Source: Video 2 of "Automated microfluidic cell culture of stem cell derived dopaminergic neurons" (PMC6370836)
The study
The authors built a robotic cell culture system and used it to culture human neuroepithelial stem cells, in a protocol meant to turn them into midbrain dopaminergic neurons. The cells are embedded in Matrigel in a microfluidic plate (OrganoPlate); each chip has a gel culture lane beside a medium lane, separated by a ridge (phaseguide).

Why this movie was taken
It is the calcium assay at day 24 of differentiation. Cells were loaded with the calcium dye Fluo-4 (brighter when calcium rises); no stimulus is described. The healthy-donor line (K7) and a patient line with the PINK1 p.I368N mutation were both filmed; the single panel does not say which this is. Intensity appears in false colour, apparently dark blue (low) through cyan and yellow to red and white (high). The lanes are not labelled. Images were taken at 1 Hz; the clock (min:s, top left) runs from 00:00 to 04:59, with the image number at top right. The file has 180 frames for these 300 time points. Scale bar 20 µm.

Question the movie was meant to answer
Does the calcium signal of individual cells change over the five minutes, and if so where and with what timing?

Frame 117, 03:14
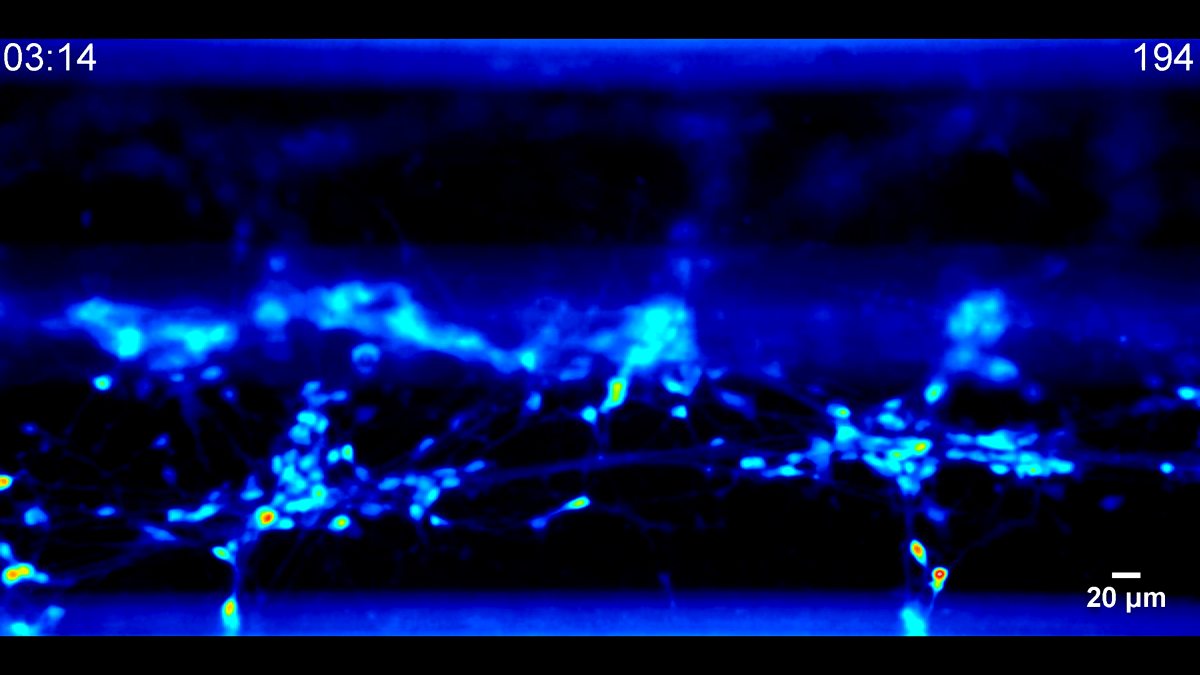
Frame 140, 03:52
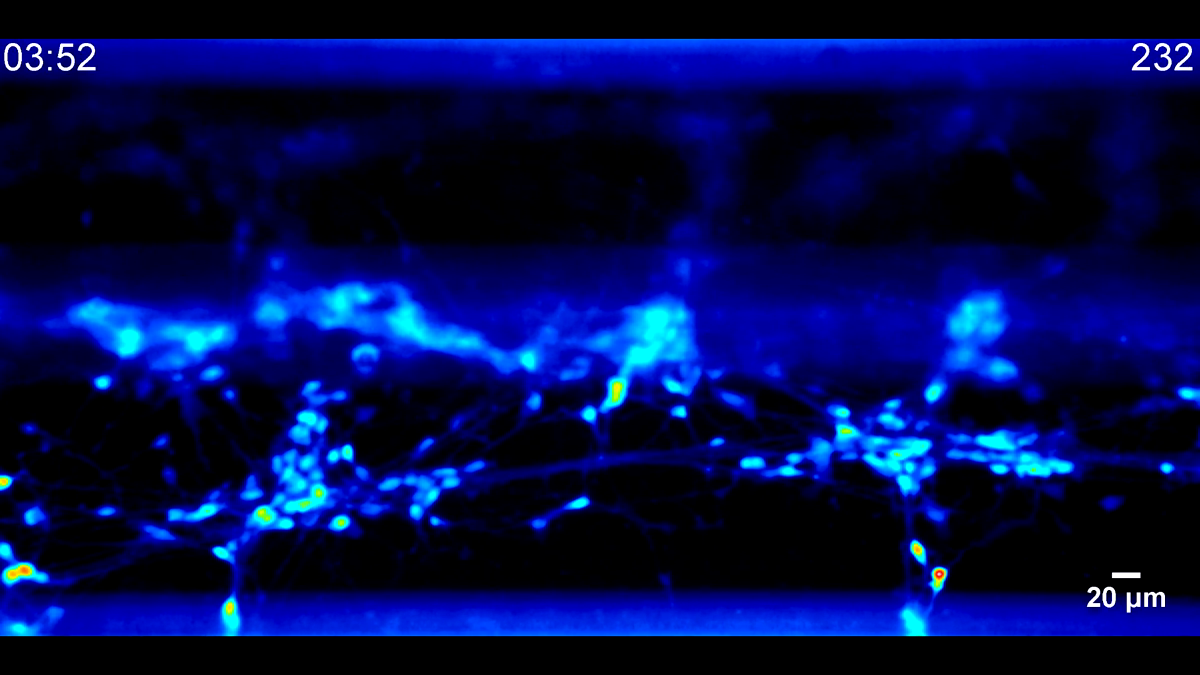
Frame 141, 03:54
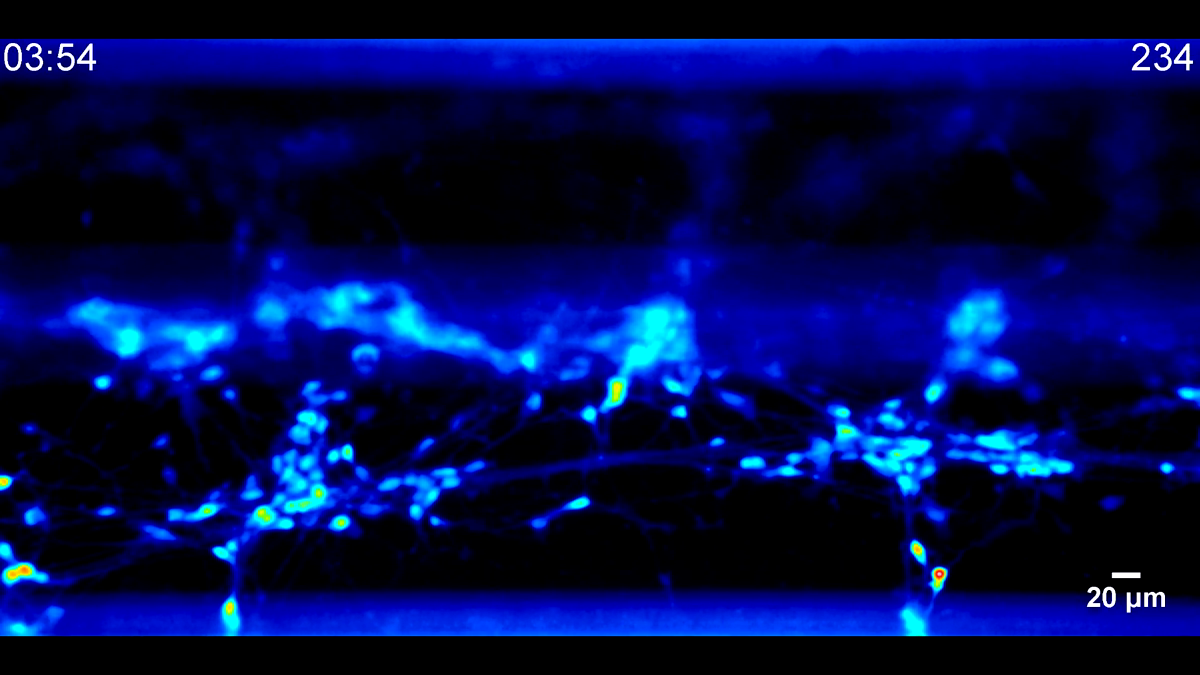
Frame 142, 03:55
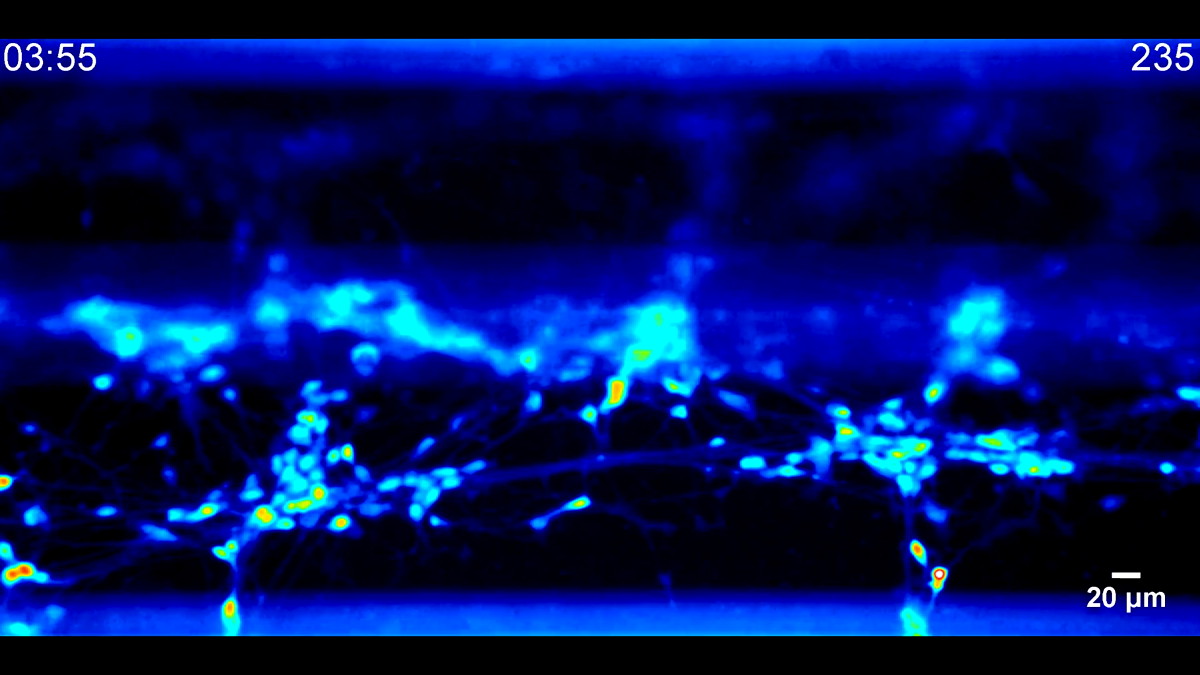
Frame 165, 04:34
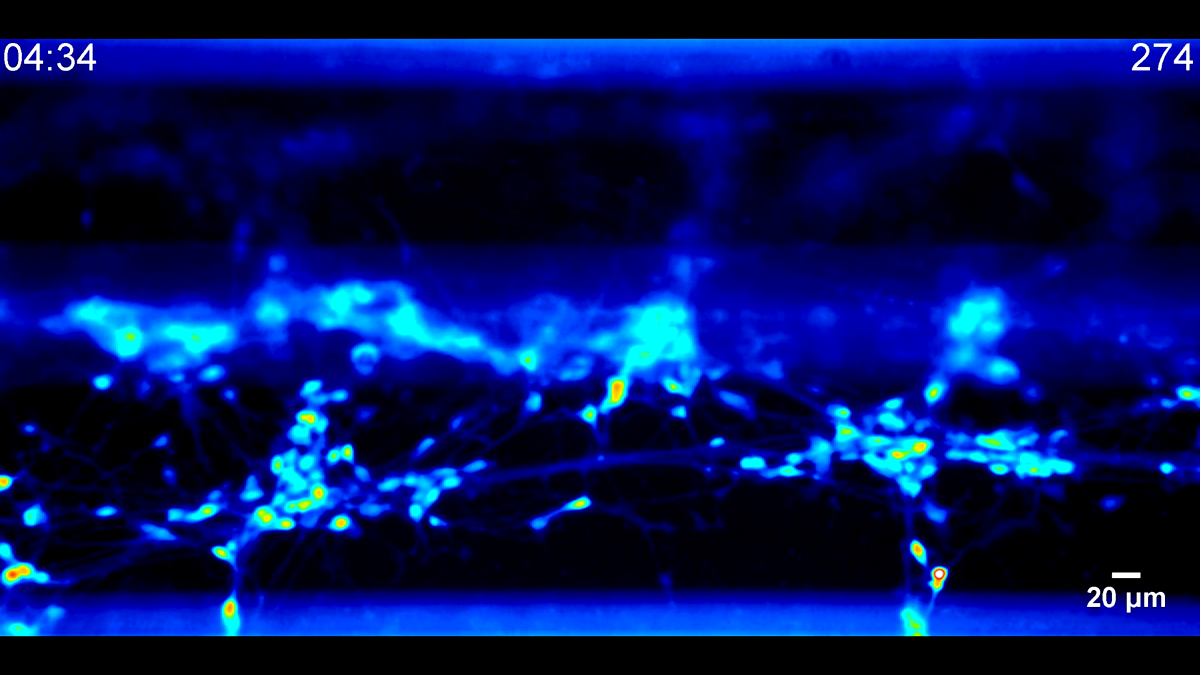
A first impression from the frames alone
Clustered calcium onsets follow a step up in light, so part of the 'spontaneous' activity may be light-evoked. Seen: about ten somata start rises at 03:57-04:00, just after the whole field and the chip borders brighten at 03:55. At least seven rise in the first 5 s of recording. At 01:42, with a faint field-wide brightening, three more rise and the side-group pair jumps by 01:47. At the dimming at 00:22 no cell clearly starts a rise. Onsets therefore cluster after apparent increases in light but not after the decrease. Inference: blue excitation light could depolarise cells, for example through heating, reactive oxygen or photochemistry in the medium. Chance overlap, and rises made easier to see by higher gain, remain plausible. If real, the assay partly measures a response to its own illumination.

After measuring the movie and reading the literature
Brightness jumps not shown to trigger neuron firing
In this one movie the overall brightness jumps three times, but nearly as many neurons start calcium rises in the first seconds after the large dimming (9) as after the large brightening (10), so the recording gives no good evidence that the microscope light sets them off.

The decisive test, deliberate light steps on fresh wells, cannot be run on this single rendered movie. What follows tests only timing.

The cells are human neurons carrying the calcium dye Fluo-4. The first reader saw rises bunch after the field brightened but not after it dimmed, and proposed that excitation light drives them.

The brightness changes are real. After I inverted the false colours, the field drops at 00:22 and rises at 01:42 and 03:55, by factors of 0.85, 1.02 and 1.11 that are nearly uniform across cells, gaps and borders. That is a lamp, exposure or gain change, not room light; which one is untested.

I removed each frame's gain and offset, followed 122 soma-sized regions (56 active, 272 onsets) and ignored intervals spanning a step, because an earlier detector invented events there. In the first three frames 10 onsets follow the brightening, 9 the dimming, 9 the recording start and 4 the small step at 01:42; a typical window holds 4.5. The claimed absence after dimming is wrong: at least 7 of 10 plotted regions show clear transients. The detector recovered injected transients about equally after every step. Of 12 regions rising in frames 142-146, 11 also rise away from the start and up-steps. Pooled up-steps lie within chance at the main threshold (p=0.13 and 0.42).

Some numbers lean the other way. At stricter thresholds only 0.6% of windows match the first frames after 03:55, and pooled p falls to 0.02-0.04 in the shortest windows. Excluding border regions gives 10 against 7. In Fig. 6F, 4 of 9 traces rise after 03:55 and about 2 of 9 after the dimming. Yet brightening and dimming never differ significantly (one-sided p at least 0.27), and without the first interval the order reverses or ties. A small effect in a few cells is not excluded.

One adjacent pair rises after both up-steps (2 of 56 regions, p about 0.01, chosen afterwards). Its delays differ, and one member also rises just before the dimming.

The paper already plots these rises. Fig. 6E is a crop of this movie: 9 of 9 predicted cell positions agree within 3.3 pixels, and 6 of 6 compared cells agree in timing. The movie is thus the healthy K7 line. Text and supplement mention no light steps in what I read.

The nearest paper opened, PMC6946540, concerns prolonged blue light and gene expression in rat cultures. The other movies hold no comparable recording in the frames viewed. Conclusion: real steps, real transients, no demonstrated link.

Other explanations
1) Brightening evokes rises. For: excess at 142 and at the recording start; the side-group pair follows both up-steps; strict-threshold p values above. Against: 9 onsets after the dimming; no excess at 62; excess at 142 gone when the first interval is left out (5 against mean 4.5); pair latencies differ (about 5 s and 1-2 s); its brighter member also rises at frame 13, before the dimming. About 7%.
2) Any light change evokes rises. For: 9 onsets each after the start and the dimming, 10 after the brightening (all in the top 2-6% of 3-frame windows). Against: fades over 5 frames (top 8-21%), except local-background 142 (0.026); no excess at 62. About 5%.
3) Display artefact only, no real rises. Against: rises persist after normalisation and match Fig. 6F traces, which the Methods say come from image stacks, in time. About 3%. Some first-interval onsets could be normalisation error (region 29).
Lamp versus exposure or camera gain cannot be separated; if gain, no light changed at the sample.

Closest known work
Nearest opened: PMC6946540 (passages): blue light on rat cortical cultures induces immediate early genes and lowers viability, prevented by photoinert medium. Same: blue light in ordinary neuronal medium. Differs: gene expression after prolonged exposure, not calcium onsets after a small step.
PMC7642238 (opened, passages): human neurons; light-reactive medium components, notably vitamins, cause blue-light toxicity over hours; includes Fluo-4 imaging. No light-step test in what I read.
PMC7010719 (opened, passages): model in which optogenetic-strength light heats tissue and raises spontaneous firing; different strength and setting (inference).
PMC6370836 (source, opened): plots transients from this movie in Fig. 6F with no light analysis.
Left as new: only the undocumented brightness steps in this recording; no new biology.

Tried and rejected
Additive ambient light: slopes differ from 1. First detector spanning the step: spurious 'rises' at 142 and 'falls' at 14, so step intervals were excluded. Regions always in the linear colour range: 38 onsets in 17 regions, too few to test, no excess. Dropping 4 bottom-border regions, and dropping the first interval after each step: reported above. One check failed on a syntax error and was rerun. Literature searches gave no direct match for light-evoked calcium in opsin-free cultured neurons.

